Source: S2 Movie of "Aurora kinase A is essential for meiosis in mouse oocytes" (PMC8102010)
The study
The authors delete the Aurka gene only in mouse oocytes (Aurka fl/fl with Gdf9-Cre) and test what this kinase does during meiosis I, and whether its relatives AURKB and AURKC can replace it.

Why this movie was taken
It compares live maturation of a control oocyte (left, WT, Aurka fl/fl) and an Aurka knockout oocyte (right, KO), both released in culture from prophase I arrest. Gray/white is CDK5RAP2-EGFP, marking acentriolar microtubule-organizing centers (aMTOCs), which in oocytes lack centrioles; magenta is H2B-mCherry (chromosomes); green is SiR-tubulin (microtubules). Top panels show fluorescence as maximum-intensity light-sheet projections (31 sections, 2 µm apart); the lower panels appear to be transmitted-light views of the same oocytes (not described in the paper). Frames are 10 min apart; the printed clock (h:min), relative to nuclear envelope breakdown, runs from -00:10 to 12:00. Scale bar 10 µm.

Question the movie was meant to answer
How do the aMTOCs, microtubules and chromosomes behave over time in oocytes with and without AURKA?

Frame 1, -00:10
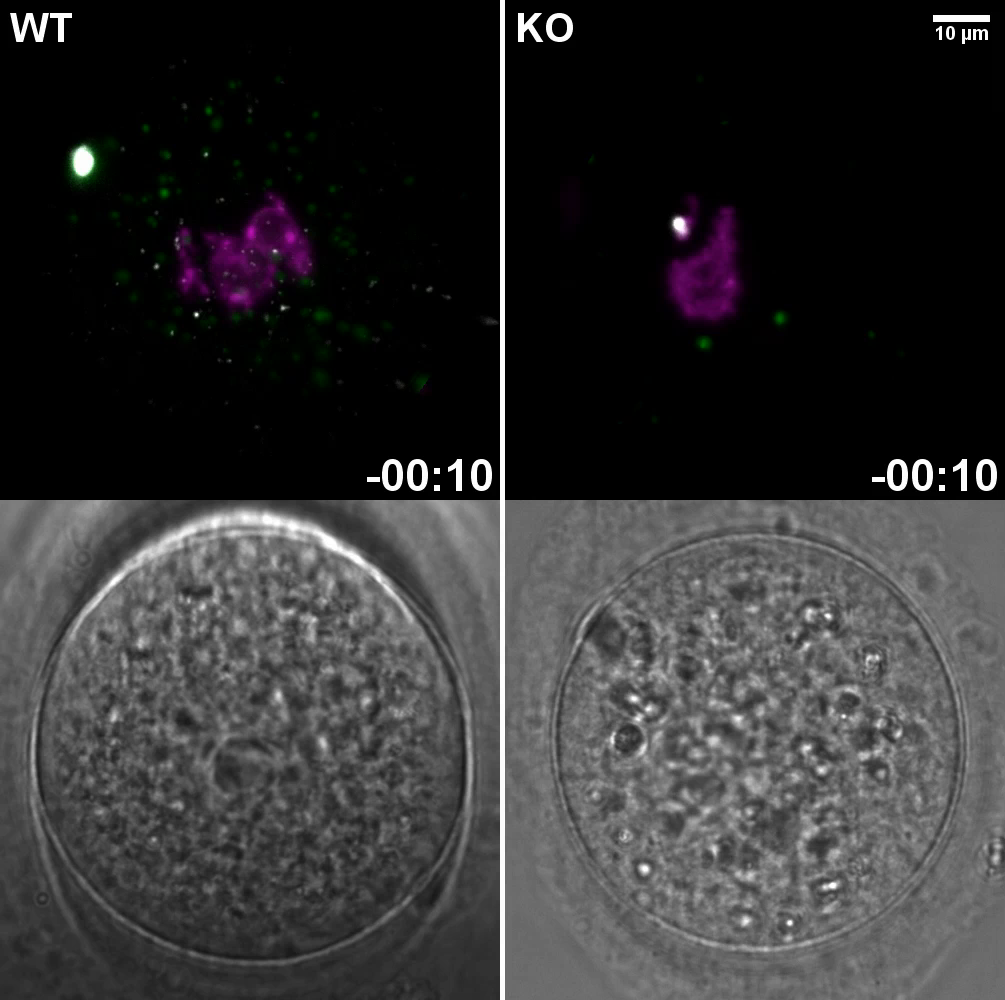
These are fully grown mouse oocytes about to leave prophase I arrest and begin meiosis I. They lack centrioles, so the spindle has to be built by acentriolar MTOCs, marked here by CDK5RAP2, together with microtubules that form around the chromosomes. In normal oocytes, large aMTOCs are known to break up around nuclear envelope breakdown. The fragments spread around the chromosomes and are sorted into two poles as a microtubule ball becomes a bipolar spindle, which then moves to the cortex and segregates homologs into a polar body. The movie asks which of these steps fail without AURKA, when AURKB and AURKC are still present.

Ten minutes before breakdown, neither oocyte has a spindle: SiR-tubulin marks only scattered cytoplasmic spots and, in the control, the large aMTOC. Control chromatin still wraps a rounded body, probably the nucleolus seen in transmitted light, and knockout chromatin forms a compact, notched mass. The control has one large aMTOC far from the chromatin, toward the cortex, and many small CDK5RAP2 puncta, some over the chromatin. The knockout shows a single compact focus beside its chromatin and almost no puncta. This may be an early dispersal defect, but marker expression could differ between these two cells.

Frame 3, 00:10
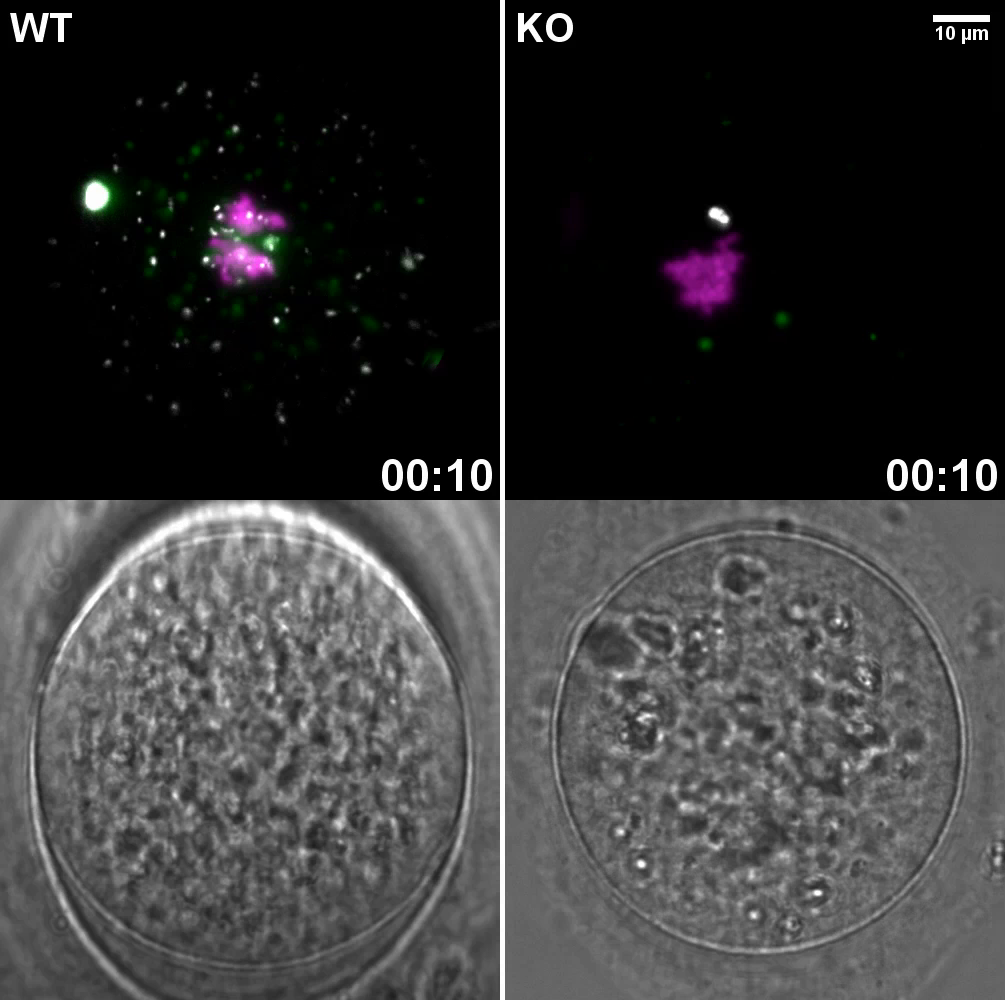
Both oocytes have now lost the nuclear envelope and are condensing their chromosomes, but only the control has begun to gather aMTOCs and microtubules around them. Its nucleolus-like body disappears at breakdown, and its chromatin shrinks from about 23 to 13 µm across. CDK5RAP2 puncta become brighter and cluster on and between the chromosome masses, where a small SiR-tubulin patch appears by 00:10. This is probably the first spindle nucleation, as cytoplasmic tubulin meets the Ran-GTP known to form around chromatin. The large cortical aMTOC stays whole and has moved only slightly inward, so the clustering puncta probably come from other fragments, or grow by recruiting CDK5RAP2.

In the knockout, the chromatin also compacts into a knobbly mass, so breakdown and condensation proceed without AURKA. Its single aMTOC becomes two-lobed but does not disperse, and no microtubules are detectable beside it. AURKA and PLK1 are both known to be needed for breaking up aMTOCs (PMC11461192, PMC4501430), but the control's large aMTOC is also whole, so the clearer difference now is the lack of puncta and microtubules around the knockout chromatin. Weaker labelling remains possible.

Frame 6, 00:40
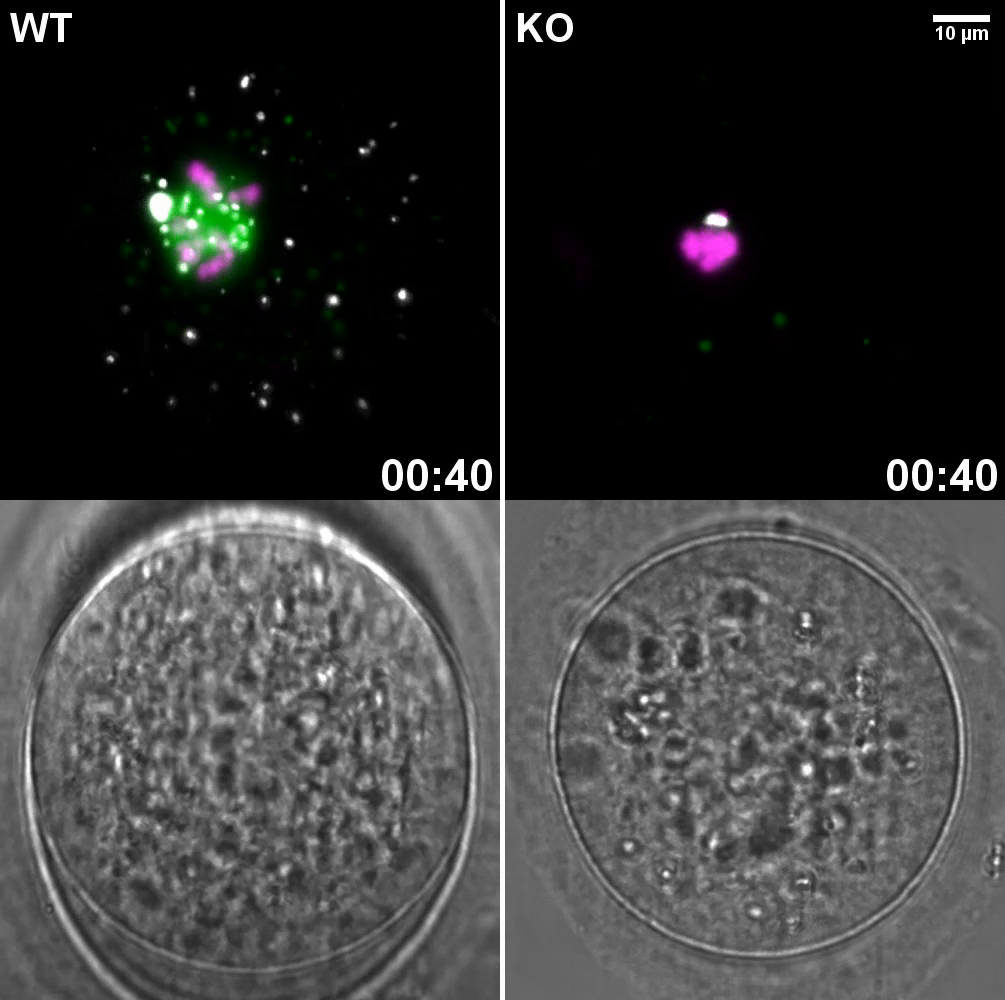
The control is building its microtubule ball, while the knockout still shows none. Between 00:10 and 00:20 the control's SiR-tubulin patch grows to fill the space among the chromosomes, then brightens. Chromosome masses move toward its rim, probably pushed out by microtubule growth, and CDK5RAP2 foci stud the ball without two poles yet. The large aMTOC moves about 11 µm inward, fastest between 00:20 and 00:30, while the ball shifts about 6 µm toward it, until they touch. This mutual approach suggests microtubules linking them, probably pulled by dynein. Small foci now flank the large aMTOC, but they may be neighbours rather than shed pieces. Cytoplasmic puncta become fewer and brighter, perhaps by merging.

In the knockout, chromatin compacts from about 14 to 10 µm and moves against the nearly stationary aMTOC, still one short bar. Contact with chromatin therefore has not dispersed it or produced detectable microtubules. Microtubules too sparse to detect, or actin, could have moved the chromatin.

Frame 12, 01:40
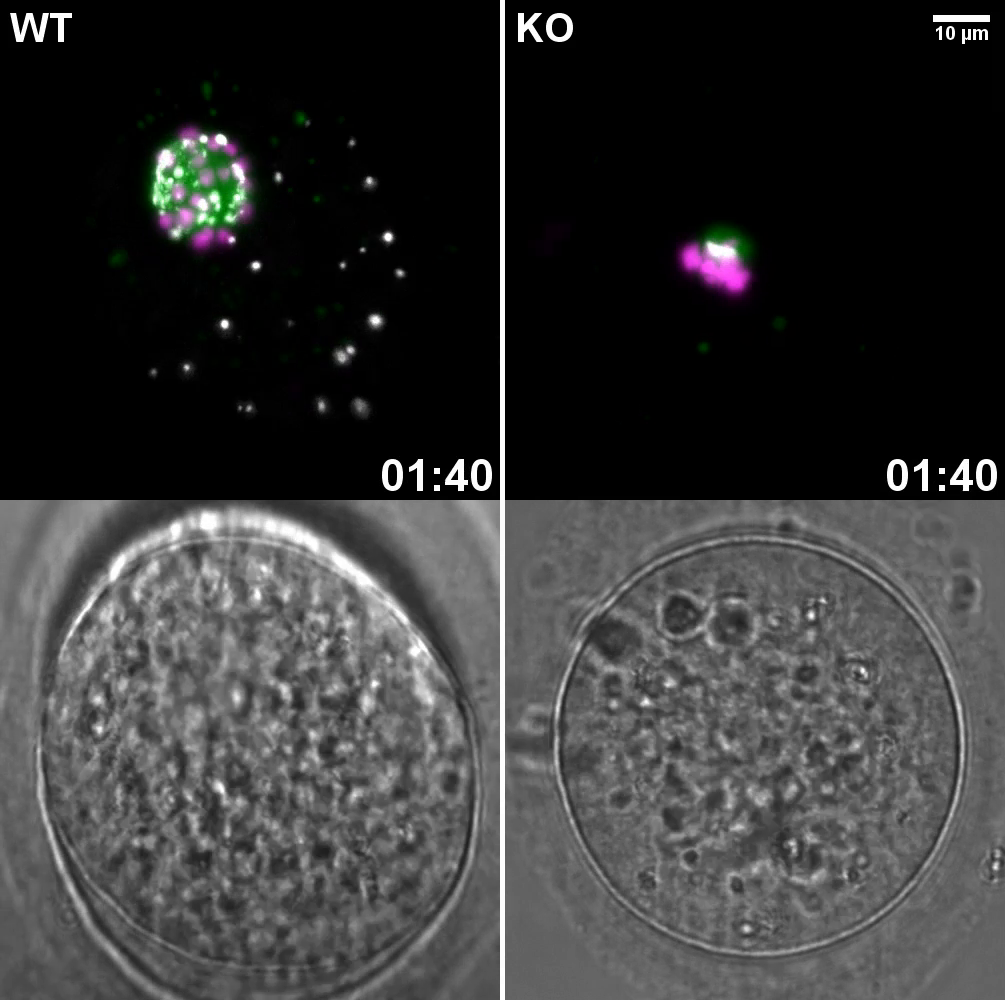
The control's large aMTOC is now breaking up, but only after docking on the microtubule ball. It loosens and hollows by 01:00, stretches into an arc along the ball's edge by 01:10-01:20, and resolves into many small foci that now stud the ball with its earlier CDK5RAP2 foci. This fits the known softening of aMTOCs by PLK1 and, after breakdown, separation of fragments by KIF11 sliding microtubules (PMC4501430). Chromosomes resolve into discrete bodies, probably bivalents, many at the ball's rim; no poles are evident yet.

The knockout finally assembles microtubules, about 50 minutes after the control. A trace of SiR-tubulin appears beside the aMTOC at 00:50, is clear by 01:00, and grows into a cap over the aMTOC, away from the chromatin, suggesting aMTOC-based nucleation. Without AURKA, microtubule assembly is thus delayed here, not abolished. The aMTOC lengthens from about 4.5 to 6.5 µm but stays one cluster, with chromatin clumped on one side. Both oocytes now have an aMTOC next to growing microtubules, so the contrast between a dispersed and an intact one is informative.

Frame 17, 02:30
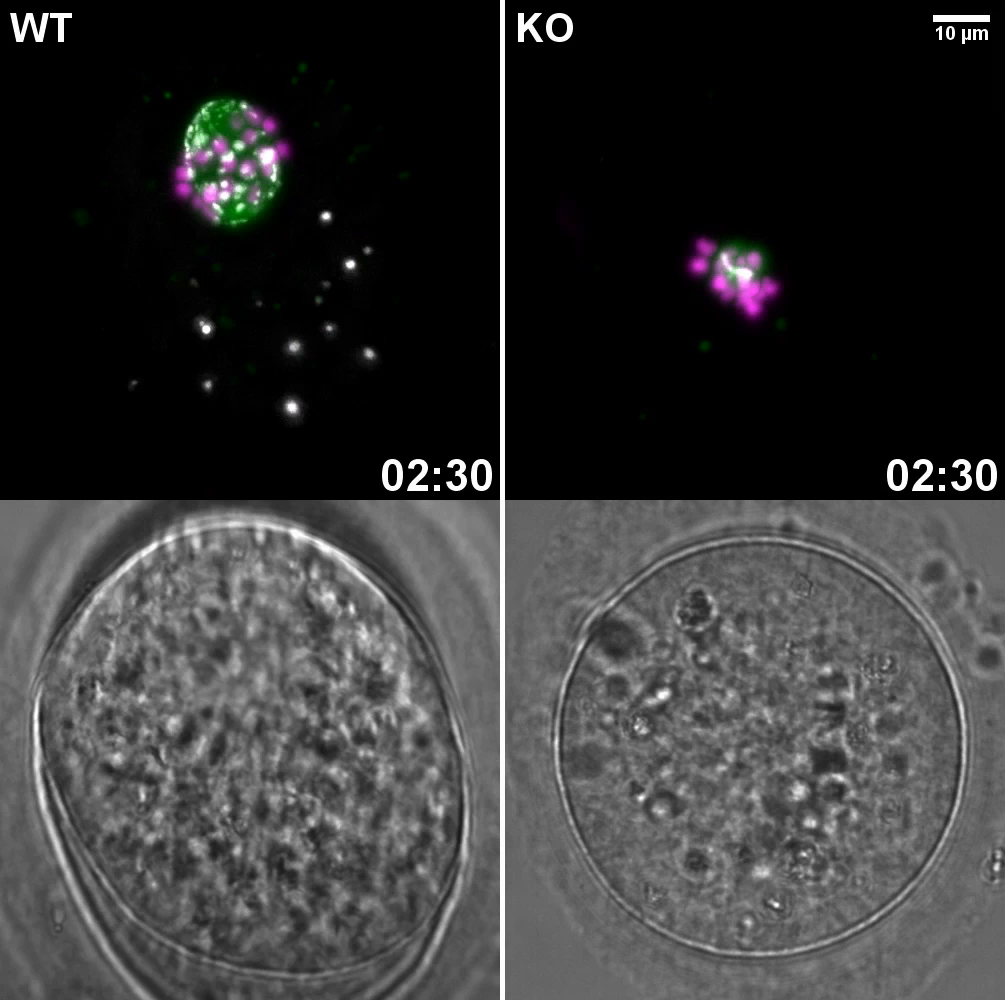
The control's microtubule ball is becoming bipolar. Round until about 02:00, it lengthens to an oval of roughly 22 by 17 µm, and its chromosomes shift from the whole rim into an oblique belt, leaving both ends chromosome-poor. CDK5RAP2 foci still dot the middle as well as one end, so aMTOC sorting is incomplete. The elongation is probably driven by KIF11 sliding antiparallel microtubules. Some cytoplasmic aMTOCs apparently merge, and those nearest the ball disappear, perhaps captured by it. Ball and cytoplasmic foci turn in the same sense, so most of the ball's displacement is probably oocyte rotation, not spindle migration.

In the knockout, the chromatin clump opens between 02:00 and 02:30 into discrete bodies around the aMTOC, which moves about 5 µm into them. The small microtubule mass is probably pushing chromosomes apart, about an hour later than in the control. The aMTOC bends and becomes irregular but remains one connected structure: without AURKA, microtubules can deform it but have not yet dispersed it.

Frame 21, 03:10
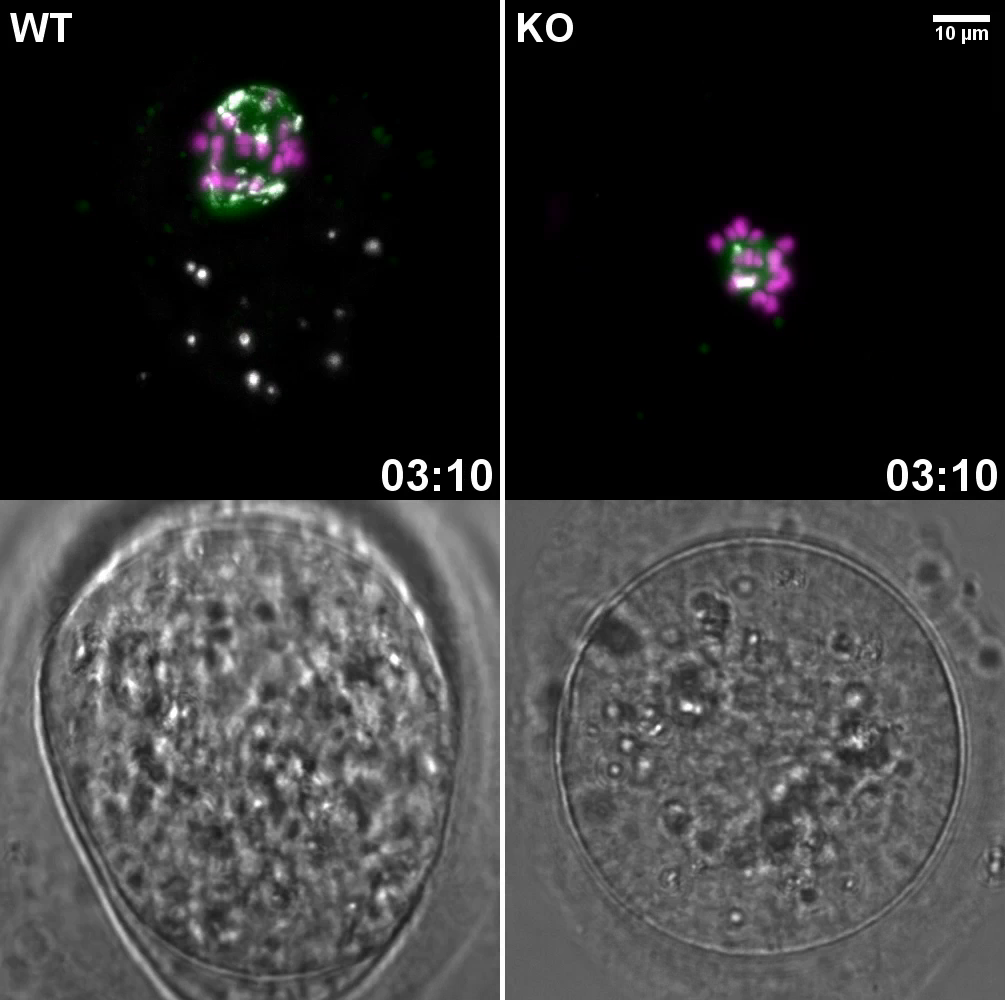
The control oocyte is now sorting its aMTOCs into two spindle poles. CDK5RAP2 foci stud the whole microtubule ball until about 02:50, then thin out in the middle. By 03:10 most form two broad arrays at opposite ends, with a few left near the chromosomes. The spindle stays about 22-23 µm long, so this step redistributes foci along an already elongated spindle, probably by KIF11 sliding, with dynein gathering minus ends. Chromosomes fill the belt between the arrays, and some look stretched along the spindle axis, perhaps early bipolar tension. About ten cytoplasmic aMTOCs remain outside, so not all are destined for the poles.

In the knockout, chromosomes spread into a ring around a microtubule mass only about 9 µm across, resembling the control's early ball. The aMTOC is drawn out along this mass into a curved band, which thins by 03:00 and by 03:10 is a large bar and a smaller focus about 6 µm away. Microtubule forces probably pulled it apart, although a faint connection could be missed. Fragmentation without AURKA is therefore late and coarse rather than absent, and no bipolar axis is established.

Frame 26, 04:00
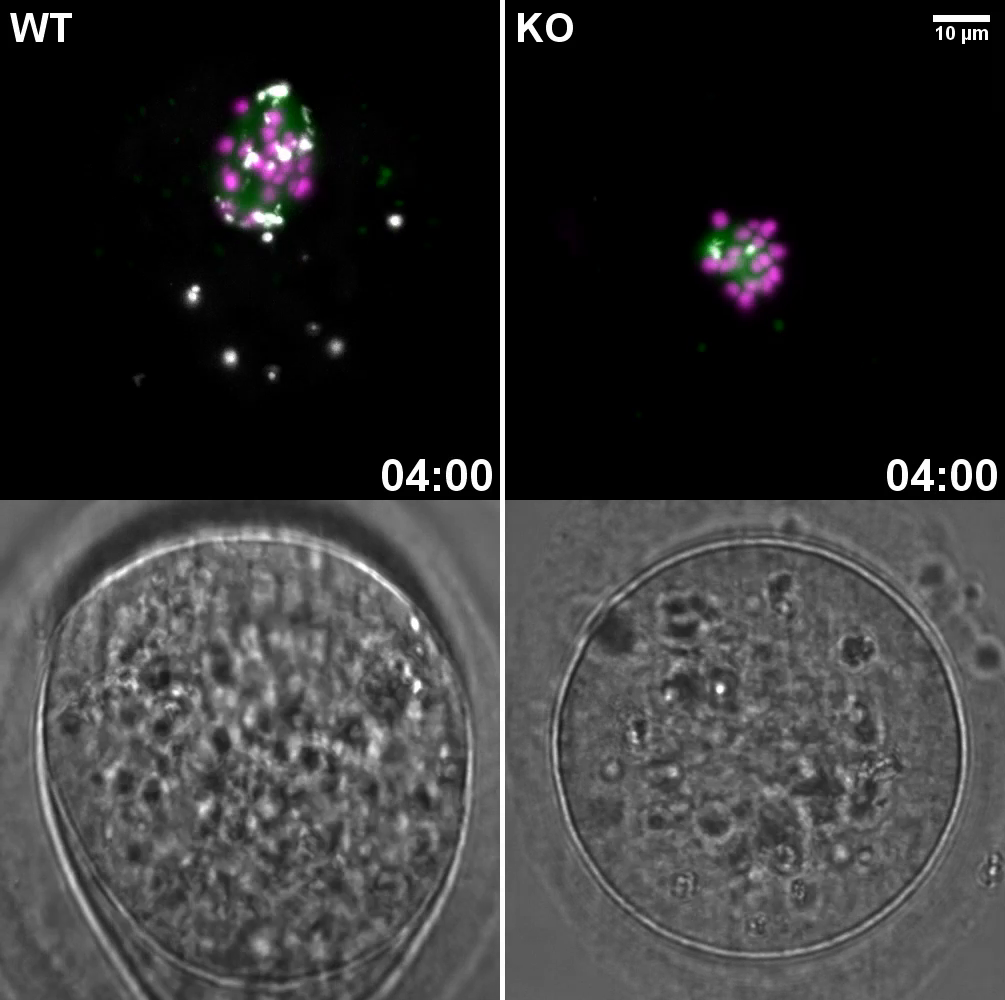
The control spindle is lengthening while its poles consolidate, from about 22 to 25 µm, consistent with continued KIF11 sliding. CDK5RAP2 gathers into a compact cap at one end and a smaller cluster opposite, but bright foci lie along one side and, from 03:40, among the chromosomes. The 03:10 arrays therefore overstated sorting, perhaps because the spindle was viewed from a different angle. Chromosomes now spread along much of the spindle, so this is still prometaphase, before alignment. One cytoplasmic aMTOC drifts inward, then apparently jumps about 10 µm toward the nearer pole after 03:50, probably pulled by dynein along microtubules. This suggests poles can gain late material.

In the knockout, two CDK5RAP2 foci persist about 6 µm apart, supporting a real but coarse split. The larger focus moves to the edge of the microtubule mass, and most chromosomes lie on the other side. The mass remains about 10 µm across, without opposed poles. Without AURKA, separating the aMTOC into two has not been enough to build a bipolar spindle.

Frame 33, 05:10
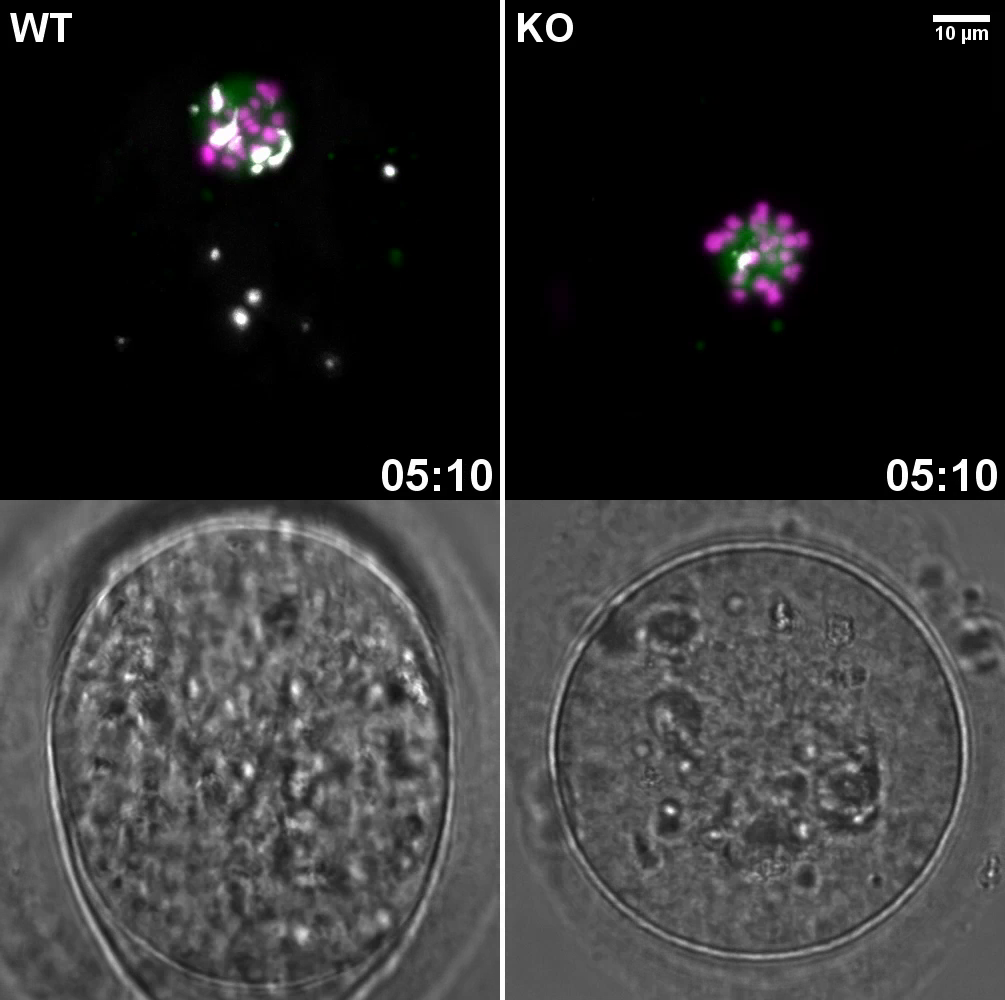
The control's aMTOC material is consolidating into fewer, thicker bodies. Fine foci give way to bars and arcs by 05:10, probably as dynein gathers fragments and they fuse. The focus beside the near pole disappears by 04:10, fitting capture by the spindle. Chromosomes still show no clear plate. The spindle's outline shrinks from about 25 to 18 µm, mostly by 04:50, and becomes nearly round. It is probably tilting end-on rather than collapsing, because cytoplasmic aMTOCs shift in the same general direction and the oocyte outline changes, although true shortening cannot be excluded. Much of its 7 µm approach to the cortex may therefore also be oocyte rotation.

In the knockout, the microtubule ball keeps growing slowly, to about 12 µm, and chromosomes move outward into a fuller ring about 18 µm across, probably pushed by microtubules. The two CDK5RAP2 foci stay 5-6 µm apart until 04:20, close to about 3 µm by 04:30 and appear as one body by 04:40. The split thus lasts more than an hour before the pieces rejoin or overlap; aMTOCs are also known to merge again when KIF11 is inhibited (PMC4501430). The main aMTOC now lies inside the ring as a bent body, and no opposed poles have formed.

